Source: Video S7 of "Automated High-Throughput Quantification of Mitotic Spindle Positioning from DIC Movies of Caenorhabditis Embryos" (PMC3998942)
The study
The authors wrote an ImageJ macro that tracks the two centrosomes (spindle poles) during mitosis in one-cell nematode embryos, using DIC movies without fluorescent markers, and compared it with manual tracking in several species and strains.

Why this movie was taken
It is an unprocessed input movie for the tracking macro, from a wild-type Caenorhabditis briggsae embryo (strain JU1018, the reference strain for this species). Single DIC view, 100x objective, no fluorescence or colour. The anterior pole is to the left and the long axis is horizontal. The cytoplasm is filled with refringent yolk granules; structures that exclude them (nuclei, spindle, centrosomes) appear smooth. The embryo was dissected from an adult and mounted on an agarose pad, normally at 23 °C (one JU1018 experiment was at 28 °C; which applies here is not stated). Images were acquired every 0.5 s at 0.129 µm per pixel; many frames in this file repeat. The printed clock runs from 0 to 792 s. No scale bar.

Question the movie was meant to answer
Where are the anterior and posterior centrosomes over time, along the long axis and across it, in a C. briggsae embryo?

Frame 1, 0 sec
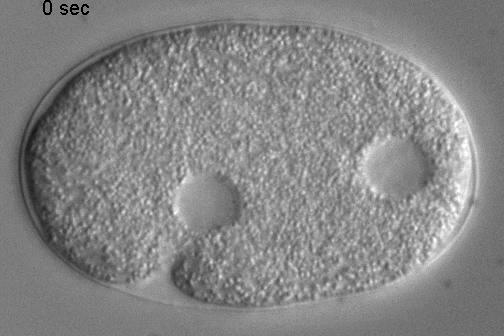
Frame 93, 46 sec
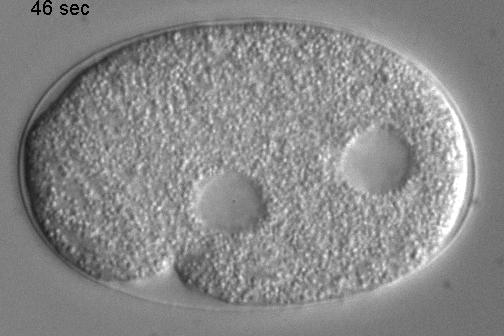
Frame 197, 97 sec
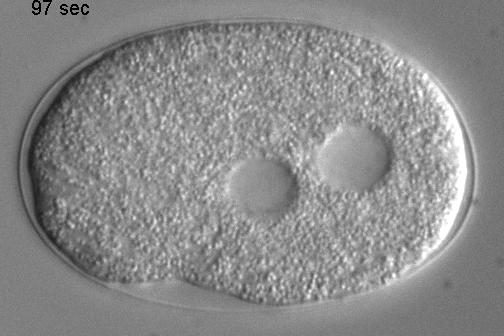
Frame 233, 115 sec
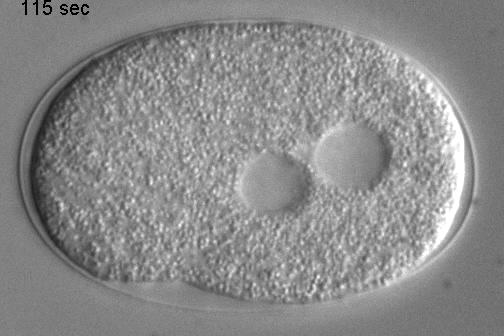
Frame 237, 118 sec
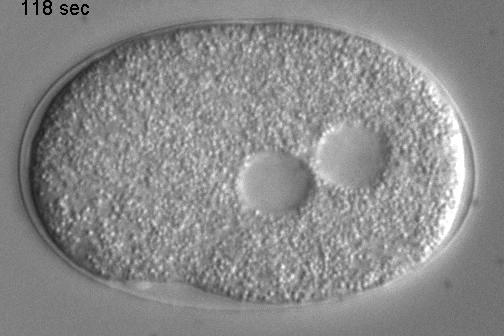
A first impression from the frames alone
Pseudocleavage and the leading cytokinetic furrow form on the same side. Seen: at 0 s the deep cleft opens on only one side in this plane. About ten minutes later the cytokinetic furrow dents first on that same side, clear at 610 s, while the opposite cortex dents only around 640-655 s. Known: C. elegans rings close asymmetrically, with anillin and septins needed for this. Inference: a lasting local difference in the cortex (actomyosin, anillin/septin, a polar body, or mounting geometry and a persisting shell gap) could bias both events. In one embryo, a match by chance between two sides of a section is easily possible.

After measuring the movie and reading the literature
Two successive furrows start on the same side
In one worm egg, the temporary fold made before division and the first notch of the real division appear on the same side of the optical section about ten minutes apart, but this was clear in only one of the four embryos that could be compared, so a chance match is the simplest reading.

The link proposed between the two furrows could not be tested: it needs many embryos, an end-on view and labelled cortex, none of which these files offer. What is clear is one embryo of four in which both events can be compared.

Before its first division a nematode egg makes a temporary fold, the pseudocleavage furrow, which relaxes before the true cleavage furrow cuts the cell. The first reader noticed that in this C. briggsae embryo both appear first on the lower side of the image. That is correct. At the start the lower cortex is folded in by at least 3.3 um while the upper cortex is flat. At the division plane the lower cortex later indents by 0.6 um at 599 s and the upper at 629 s; the lead is also 30 s at 1 um and about 50 s at 2 um, but only 15-25 s by eye in the kymograph. A second measure and raw crops give the same order. The refocus and the illumination step both come earlier. The folds lie near 31% and 53% of cell length.

Of five other movies, three show both events and none repeats the match clearly. S11 has an early fold biased to the top, but its cleavage sides differ by only 0-6 s, and the hull measure shows no top lead. S1 leans to the top in both events with an unusable bottom trace. S5 leans against: the early fold is sharper below, cleavage dents first above. S3 ends too soon and S9 starts too late.

One-sided cleavage is the usual mode in the C. elegans zygote (PMC12013513), arising from delayed furrowing of the lagging cortex (PMC10709429). Pseudocleavage lacks the local RhoA and myosin increase that marks cytokinesis (PMC5117871), which argues mildly against one shared patch. By eye the shell gap has closed at the later furrow site. Polar-body-like material and the oocyte pronucleus lie with the fold here, but opposite it in S11 and S3. With two visible sides, independent events match about half the time, so chance is the simplest explanation.

The source paper does not report furrow side in the text or figures examined; Fig 2, Figs S1-S6, Table S2 and movie S8 were not opened. The nearest work opened is PMC12013513. I found no paper comparing pseudocleavage side with the leading edge of cytokinesis. That remains an open question, not a finding. Nor was it checked whether the cell turned inside its shell between the two events.

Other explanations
A. Lasting cortical difference on one side (myosin, anillin/septin, or history of the first fold), about 12%. For: clear same side in 1 embryo, weak leaning in S11 and S1. Against: S5 leans the other way (sharper early fold at the bottom, cytokinetic dent first at the top); different axial position; a long interval of smooth cortex between the events; PMC5117871 finds no local RhoA or myosin increase at the pseudocleavage equator, unlike cytokinesis. No marker here, so untested.
B. Geometry: shell room, mounting or compression favouring one side, about 10%. For: space between eggshell and membrane affects furrows in a model (PMC6053242), and mechanical cues affect ring closure (PMC10709429). Against: by 400-575 s the bottom cortex is back against the shell at the later furrow site and, by eye, both sides look about equally close. Compression was not measured.
C. Polar body or oocyte pronucleus marks the side, about 3%. For: here a small refractile body (polar-body-like, identity inferred) sits at the lower left and the oocyte pronucleus is near the cleft. Against: in S11 and S3 the polar-body-like material and the anterior pronucleus lie low while the deeper early fold is at the top.
D. Imaging artefact (focus, DIC shading, illumination): rejected for the existence of the lead, since the focal and illumination steps come earlier. One plane still cannot show where the deepest point of either ring is.

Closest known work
Nearest: PMC12013513 (opened, passages): unilateral furrowing in the C. elegans zygote, leading edge before lagging edge, anillin-dependent, side set by spindle-independent signals that are 'incompletely understood'. Same: one-sided furrow with a delay of tens of seconds (about 20 s in one legend, from a different imaging view, so not directly comparable). Differs: C. elegans; the passages read do not relate the side to pseudocleavage.
PMC10709429 (opened, passages): asymmetric ring closure from delayed lagging-edge furrowing through suppressed ring-directed flow. Same: time lag between edges. Differs: searching it for 'pseudocleavage' gave no passage about that fold.
PMC5117871 (opened, passages): compares pseudocleavage and cytokinesis as two ingressions made by flow-aligned filaments. Same: both folds in one zygote. Differs: profiles along the long axis; side not compared in the passages read.
PMC6053242 (opened, passages): model in which eggshell room affects pseudocleavage. Differs: no cytokinetic-side comparison in the passages read.
The 2007 description of unilateral furrowing (Maddox et al.) was seen only as a citation.
Left as new: one C. briggsae example, and an untested question about side matching.

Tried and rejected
Hull-depth segmentation follows the eggshell over much of S1, S5 and S9, so it was relied on only to check the main movie. In S11 it shows no top lead in cytokinesis (the bottom becomes the deeper side near 630 s), which weakens that leaning. In S5 it shows about 3 um at the bottom early and almost nothing at the top, but the mask follows the shell there.
The chord-based measure recovers the visible folds in the main movie and S11 but fails in S5, where plainly visible folds gave no signal. In S1 it gives an early top bias (1.11 vs -1.15 um) and a top cytokinetic crossing at 438.5 s, but the bottom trace is too noisy to use (baseline 1.31, scatter 0.40, crossings at 413 and 576.5 s). By eye in S1 both folds are shallow and on both sides, the cytokinetic top perhaps about 10 s earlier.
S5 by eye: cytokinetic dent first at the top, about 15-30 s before the bottom; pseudocleavage on both sides, broad at top and sharper at bottom.
S9 also shows a top-led cleavage furrow, but its movie starts after pseudocleavage, so it says nothing about a link.
Shell gap as a lasting cause at the furrow site: not supported. Rotation of the cell within the shell was not measured, so the same image side need not be the same cortex.

